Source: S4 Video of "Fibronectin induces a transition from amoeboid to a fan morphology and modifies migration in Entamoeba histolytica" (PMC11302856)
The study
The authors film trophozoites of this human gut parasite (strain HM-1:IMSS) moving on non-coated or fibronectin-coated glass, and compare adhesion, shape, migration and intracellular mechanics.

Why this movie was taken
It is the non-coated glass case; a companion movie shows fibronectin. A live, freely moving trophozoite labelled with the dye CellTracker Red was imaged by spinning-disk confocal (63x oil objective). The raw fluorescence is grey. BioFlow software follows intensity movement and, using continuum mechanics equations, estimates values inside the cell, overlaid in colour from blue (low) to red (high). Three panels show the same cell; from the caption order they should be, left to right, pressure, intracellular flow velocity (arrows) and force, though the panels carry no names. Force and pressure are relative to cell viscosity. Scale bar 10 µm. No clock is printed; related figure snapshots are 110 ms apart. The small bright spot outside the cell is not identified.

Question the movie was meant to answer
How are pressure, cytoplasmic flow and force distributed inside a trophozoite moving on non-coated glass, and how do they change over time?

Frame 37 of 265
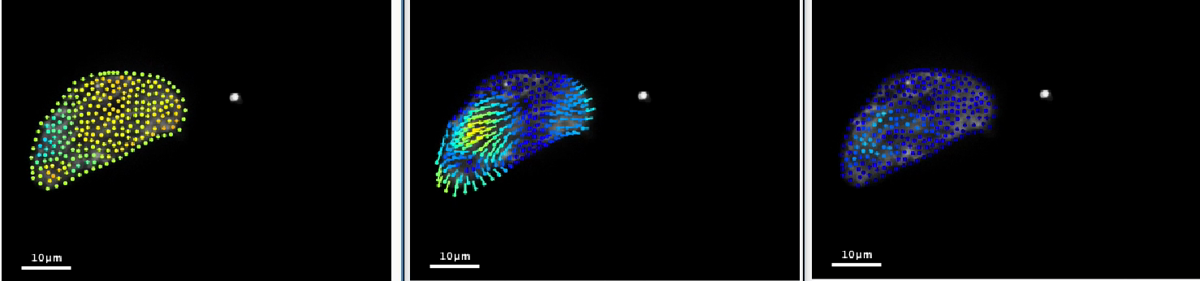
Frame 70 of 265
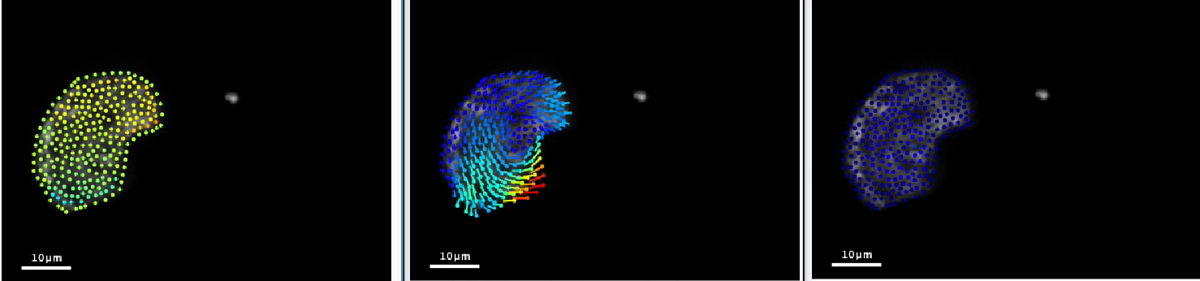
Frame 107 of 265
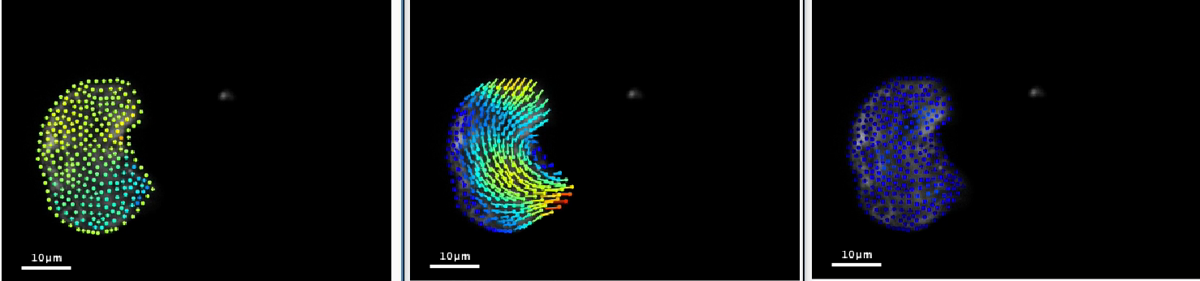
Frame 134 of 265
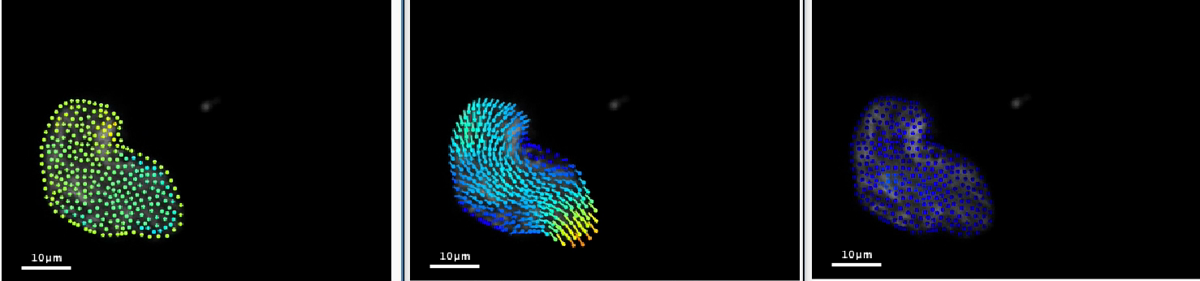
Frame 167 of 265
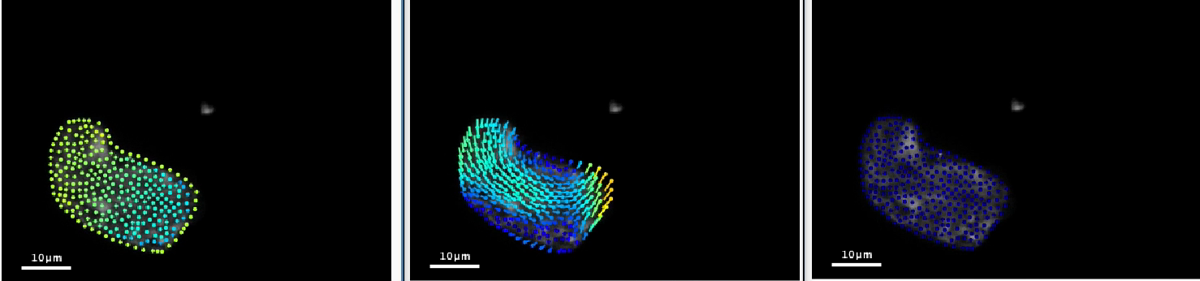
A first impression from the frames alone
A near U-turn built from front outlets that open mostly on the same side while one rear persists. Seen: the dominant outflow moves from the old tip (30) to the flank lobe (68-75), returns briefly to the old tip and front edge (83-98), then goes to the flank lobe (105-134), the shoulder (165-173) and a front bent further the same way (218-224). The heading ends roughly opposite to the start, yet the same rear keeps retracting. Established from other work: crawling Dictyostelium tends to alternate pseudopods left and right, which keeps its path straight. Inference: a biased order of opening could come from cortex rebuilt under each old outlet, from a fixed concave side, or from an outside cue. Random choice is also possible with so few switches.

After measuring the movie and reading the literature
An amoeba's U-turn with one lasting tail
One gut amoeba on bare glass turned almost right round in about 50 seconds while keeping the same tail; its bulges grew mostly toward the inside of the bend, but large shifts of the bulge went both ways, so no special rule for where bulges open is shown.

Test that cannot be run: the proposed rule, that new outlets open mostly on one side, needs many trophozoites on glass, and only one is available. Test that went against me: I had read the turn as an outlet sweeping one way along the front; measured relative to the tail, most of that sweep disappears.

What is seen, in one cell and one turn, is simple. Over 51 usable states the outline swings through about 160 degrees while one retracting tail is followed without a break. Raw S3 Video shows the same cell going on to about 230 degrees. Printed times in Fig 7D and the speeds in Fig 6 imply about 1 s per state rather than the 110 ms of the Fig 8 caption; this is inferred.

The side rule depends on how it is scored. Relative to the point opposite the tail, growth lies on the concave side in 48 of 49 states, which favours the reader, but a crescent has its tip off-centre in that direction anyway. Scored as discrete jumps over 30 degrees, it fails: 2 inward and 2 outward, or 1 and 2, or 1 and 1, depending on smoothing. With the least smoothing the jumps are net inward. The reader also missed a second outward shift at frames 115-146.

Sliding survives only in part. Two ramps toward the inner side, each followed by a reset, fill the first half; then growth slides outward, and afterwards stays almost constant. Relative to the tail, slow steps are 19 to 14, 19 to 11 and 16 to 16.

Elsewhere there is no support for a general bias: 33 against 32 slow steps in the one fibronectin cell, and 51 against 47 same-side against opposite turns over 13 fibronectin tracks. The same glass cell later alternates and then bends the other way. The bright spot on the inner side, which the cell finally touches, is an open rival, but the cell began next to it and a circle would return there.

Mechanism is untested: there is no actin or myosin label, and growth near the old tip resumes at frames 74-86. The paper shows this turn in Fig 7D and S3 Video without discussing outlet order in the passages read. Nearest is Dictyostelium with travelling protrusions and a steady rear. I call it an ordinary turn, with low interest.

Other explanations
1. Reader's rule, new outlets open mostly on the same side: 0.15. For: 48 of 49 states on the concave side, confounded by crescent shape. Against: discrete jumps 2 vs 2, 1 vs 2, 1 vs 1.

2. One-way sweep of the outlet with partial resets: 0.2 as more than body rotation. For: two ramps along the outline, 0.59->0.80 (f1-70) and 0.59->0.74 (f74-102), each followed by a reset. Against: only 2 ramps in 1 cell; f119-146 slides the other way, 0.62->0.43; f151-220 is almost flat at 0.58-0.65; drift relative to tail is small and balanced at k=4 (16/16); S5 unbiased. The flow panel confirms only some jumps and not the one at f111-115.

3. Outside cue, the bright spot: 0.15. For: outlet-to-spot angle falls from 164 to 6-11 deg by 58-66 s, the cell then reaches it and one-sided turning ends. Against: the cell starts 3 um from the spot heading away, so any such circle returns to it; not seen to take it up through f527; 1 event; spot and concave side coincide.

4. Bent shape favouring inner-side growth: 0.25, overlapping with the best explanation. Against: two shifts go outward while the bend is present.

5. Rebuilt cortex closing old outlets: 0.05-0.1. Against: growth returns to the old tip at f74-86. Untested.

6. Display/BioFlow artefact: under 0.05 for turn and tail, both visible in raw S3.

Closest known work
Nearest, PMC3305346 (opened): in Dictyostelium, protrusions travel along the boundary on roughly alternating sides, with same-side 'defects', while retraction location shifts little. Same: fixed rear, moving protrusion. Differs: species; no such U-turn in the passages read. Left as new: only a single E. histolytica example.
PMC2668753 (opened): split pseudopods alternate about 3:1; de novo ones have no side bias and change direction, so same-side pairs are an expected minority.
PMC3310873 (opened): excitable cortex with memory; recently active cortex is more excitable, opposite to 'closed old outlets'.
PMC3110194 (opened): zigzag preference proposed as general.
PMC10646312 (opened): Naegleria, lateral pseudopods steered to the front, with streaming.
PMC12140418 (opened): E. histolytica on fibronectin with or without bacteria; migration by mean square displacement; passages read do not give outlet side.
PMC7725310 (keyword search, no match).
Seen only as search results: PMC2358978, PMC7877599, PMC7465517, PMC5986921, PMC5569094.
All opened papers were read by keyword passages, not in full. No paper on outlet order in E. histolytica turns surfaced in 8 searches.

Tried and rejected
My own first reading, that the turn was mostly a one-way outlet sweep, came out largely against: relative to the tail the drift falls from +170/+211 to +23/+66 deg with weak or no sign bias. At k=1 jumps do not cancel (+71 net, slow +108), so the jump balance depends on smoothing. Loop restart at 231-232 rejected as biology. First S3 segmentation crashed; the repaired one failed on 34 of 112 frames, spacing uneven, scale set by matching cell area. Reversal counting crashed. S2 linking kept 13 tracks by path colour; low power, crossings may be mislinked. The S5 angle was not put in a body frame. Rear point in a check comes from lost area pooled over up to 11 states.

